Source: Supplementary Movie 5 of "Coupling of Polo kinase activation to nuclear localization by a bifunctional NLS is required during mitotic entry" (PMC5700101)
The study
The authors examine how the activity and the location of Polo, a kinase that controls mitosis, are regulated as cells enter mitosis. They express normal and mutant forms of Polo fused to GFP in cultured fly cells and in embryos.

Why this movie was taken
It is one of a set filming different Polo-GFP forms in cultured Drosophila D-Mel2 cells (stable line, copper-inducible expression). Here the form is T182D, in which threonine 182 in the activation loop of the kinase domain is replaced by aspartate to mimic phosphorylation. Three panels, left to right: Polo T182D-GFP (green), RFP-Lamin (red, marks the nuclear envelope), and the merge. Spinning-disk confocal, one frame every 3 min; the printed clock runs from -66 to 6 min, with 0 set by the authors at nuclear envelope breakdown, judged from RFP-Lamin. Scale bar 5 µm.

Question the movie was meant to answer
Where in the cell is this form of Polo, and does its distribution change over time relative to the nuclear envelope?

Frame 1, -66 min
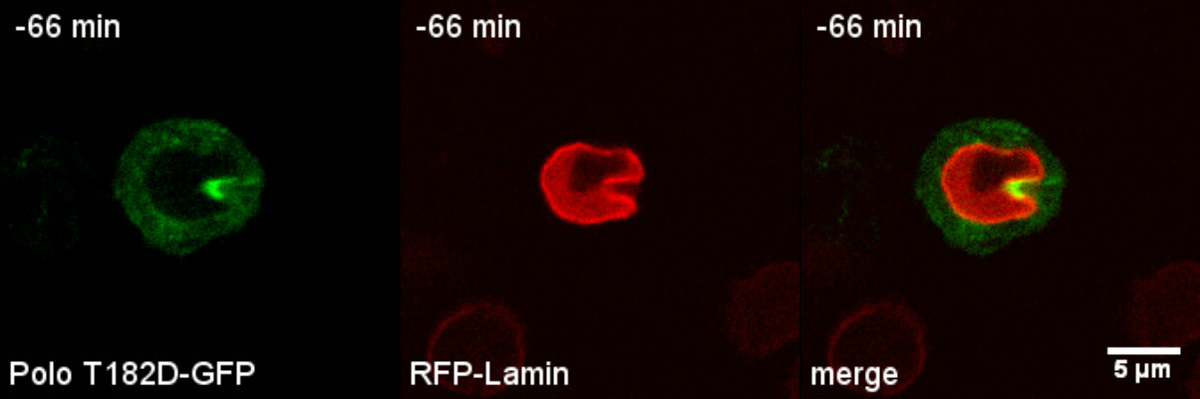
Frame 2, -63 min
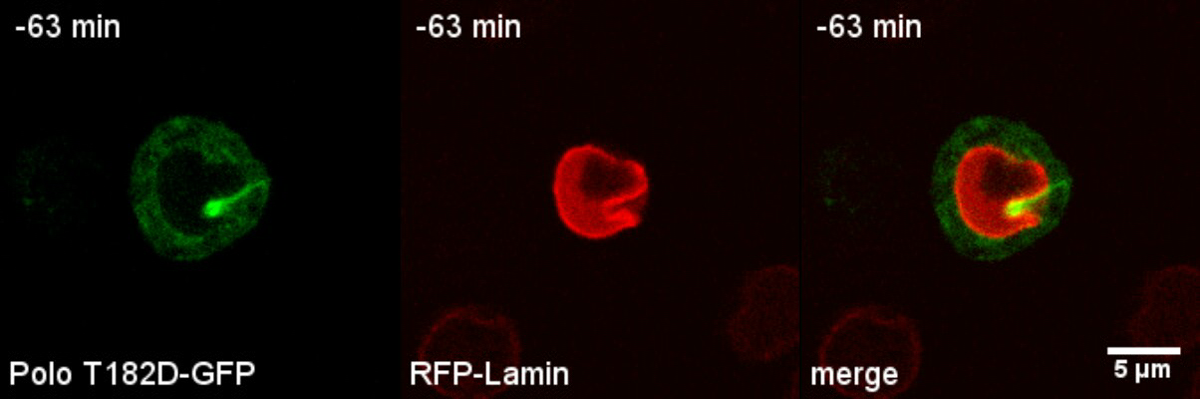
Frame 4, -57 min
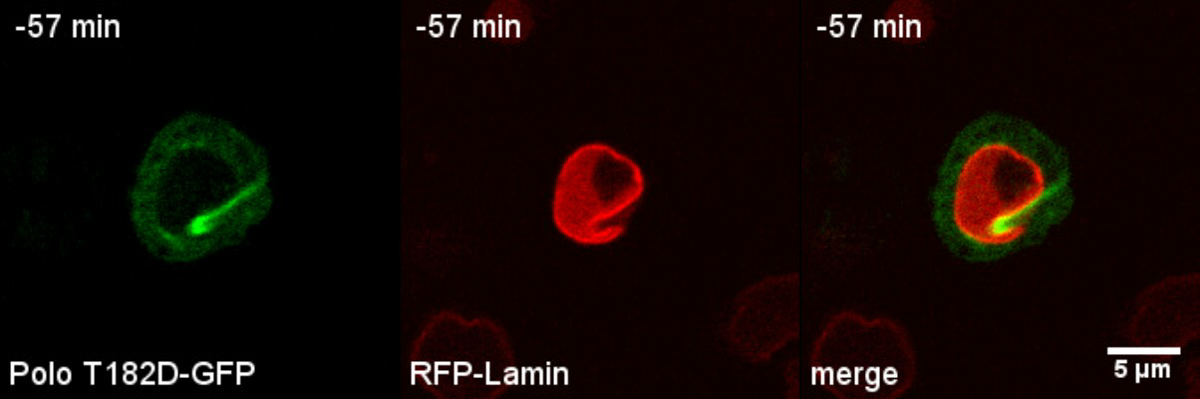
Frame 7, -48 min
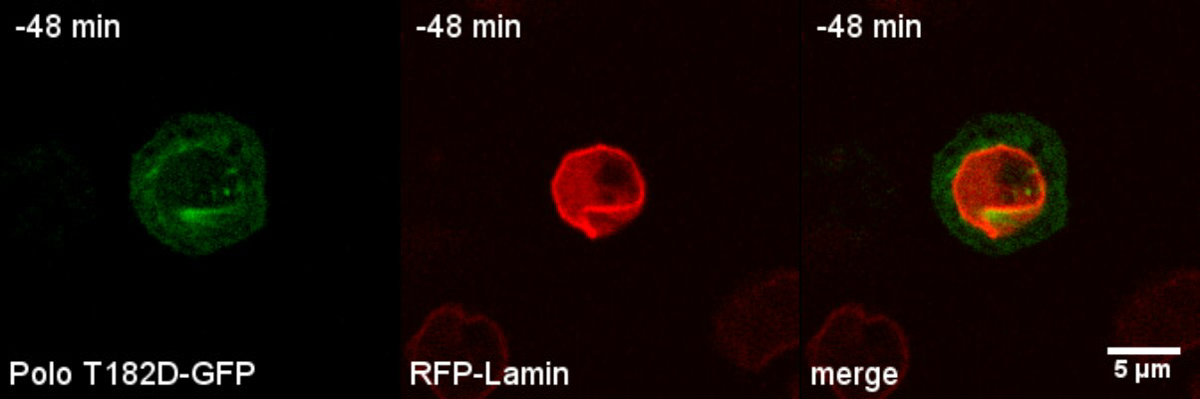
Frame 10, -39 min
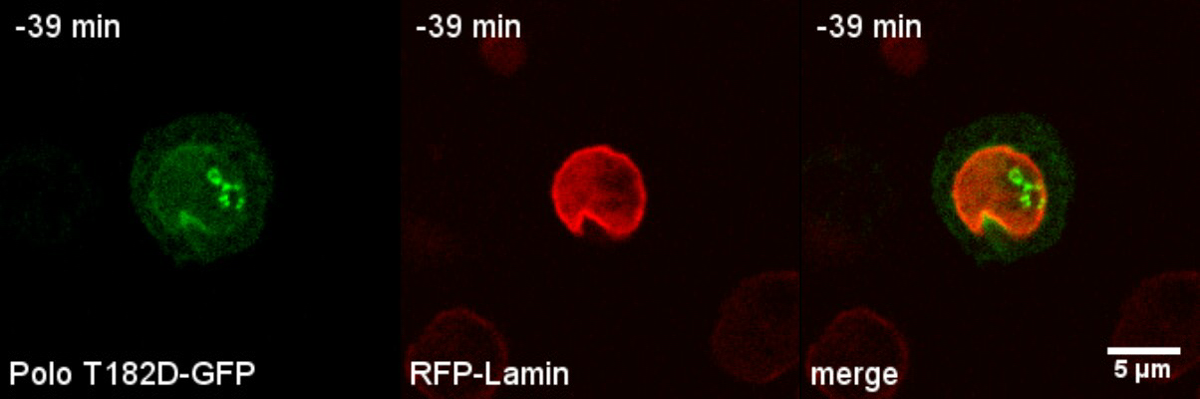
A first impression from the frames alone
A constant phosphomimetic still shows a timed switch: T182D is held out of the nucleus and on a strand, then redistributes within minutes. Frames: T182D is mainly cytoplasmic and decorates a sharp strand in the nuclear cleft from -66 to about -54 min. Between -51 and -45 min the strand fades, and nuclear foci and diffuse nuclear Polo appear. Knowledge: aspartate at 182 cannot be added or removed, and T182 phosphorylation is thought to activate the kinase domain; Map205 can hold fly Polo on interphase microtubules. Inference: if the strand is microtubules, aspartate does not prevent docking there, and a second regulated event sets when Polo leaves and enters. Candidates are phosphorylation of the tether or of Polo elsewhere, exposure of an import signal, or blocked export. Aspartate may also be only a weak mimic.

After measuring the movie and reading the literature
Always-"on" Polo still waits before entering nucleus
In the one cell filmed, a form of the mitotic kinase Polo altered to look permanently switched on still stayed outside the nucleus, partly on a fibre beside it, and began moving in only about 50 minutes before the nuclear envelope opened; the paper itself measures this and says that switching on is not sufficient.

First, what is untested: no tubulin, Map205 or Cdk1 marker, no drug and no z-stack exist for this movie. The redistribution is seen, in one cell of one; its cause is not.

Polo must reach the nucleus shortly before a cultured fly cell divides. The filmed form carries aspartate at position 182, meant to copy the activating phosphate permanently. The first reader noticed that it nevertheless waits outside the nucleus, partly on a bright strand, then enters.

That is in the pixels. The nucleus-to-cytoplasm ratio stays between 0.28 and 0.38 from -66 to -54 min, reaches 0.6 at -51, 1.2 at -45 and 2.0 at -39, and ends above 5. The strand lies in a fold of the nucleus, drops to about 40% of its early mean at -51 and is lost by -30. Lamin stays sharp and contained until about -9 min, so neither focus nor rupture explains entry. Three things count against the wording: filling takes about 28 min, not a few; the strand persists, weakened, while foci form; and the fold opens as the strand fades, so geometry may contribute.

In the single wild-type cell of Movie 3 Polo enters later, crossing a ratio of 1 at -6 min; in the single T182A cell it stays out until about breakdown. Aspartate thus advances entry without making it permanent, as the paper's n = 10 average shows.

A further requirement is well supported, but it is the authors' own conclusion. Fig. 1b prints this cell. The Discussion says phosphorylation is required but not sufficient in cultured cells, that T182D is not constitutively nuclear, and that aspartate may be an imperfect mimic or Map205 may hold Polo until its Cdk site is phosphorylated. The reader's candidates overlap these. Biochemistry fits partial relief. Timing survives Binucleine 2 and kinase death. In embryos T182D and wild type are equally nuclear, so the delay should not be generalised beyond these cells. The nearest other paper I opened, PMC11682627, restates Cdk-driven release from Map205.

What remains is the strand's time course. I tried a budget: by -45 min the nucleus gains 181 thousand counts, the cytoplasm loses 62 and the strand about 35, with the total up 50. It does not balance in one plane, so the source of nuclear Polo is undetermined. Whether the strand is microtubules is inferred.

Verdict: real observation, reasonable inference, already measured and explained in the source paper. Low interest.

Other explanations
1. Aspartate as a weak mimic alone, no separate event on Polo or Map205: for, intermediate BRET and weak residual PBD pulldown, authors cite human T210D as imperfect. Against, a static change does not by itself set a timed onset. About 20% as sole cause.
2. Another timed step in import, export or nuclear binding: for, foci appear as haze begins; authors suggest shuttling. Against, the diffuse nuclear pool also rises, so foci binding is not enough. Untested. About 25%.
3. Late breakdown rather than early entry: for, lamin persists at +6 min in this cell, unlike wild-type Movie 3. It could shift the clock offset, not the exclusion-then-entry order. Timing only.
4. Focus or fold geometry: likely contributes to strand fading and to the unbalanced total, but not to an 18-fold rise in nucleus/cytoplasm ratio with steady lamin sharpness. Under 5% for the nuclear rise.

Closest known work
PMC5700101 (source; opened): same observation, same inference and the same two candidate mechanisms. Left as new: only a strand time course in one cell.
PMC11682627 (opened; nearest other paper, same D-Mel cells): states that Map205 holds Polo on microtubules in interphase, Cdk phosphorylation of Map205 Ser283 releases it at mitotic entry, T-loop phosphorylation also promotes release; tests PP2A-Tws reversal at exit. Differs: no T182D filmed at entry in the passages read.
PMC8755526 (opened by passages; human PLK1): dimerisation limits importin binding and nuclear entry in G2; T210E blocks dimerisation. Same idea of a gate, different mechanism and species.
PMC7812317 (search result only; not opened): T210D partly rescues a G2 arrest.
The original 2008 and 2014 Map205 papers were searched for and not returned; known only as cited above.

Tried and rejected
Clipping, repeated frames, focus, bleaching and envelope leakage checked: none accounts for the nuclear rise. Masks fail after breakdown in the WT and T182A movies; those late values were not used. I first argued that the nucleus is filled mainly from the diffuse cytoplasm; the direct budget does not support this: cytoplasmic loss is only 180 of 387 thousand counts by -21 min (62 of 181 by -45) and the total rises, so the claim is withdrawn. A generous estimate of all bright excess before entry is 105 thousand, so the strand share could be larger than the 54 thousand first used. Lead or lag between strand loss and nuclear rise cannot be resolved at 3 min: both are changed at -51.

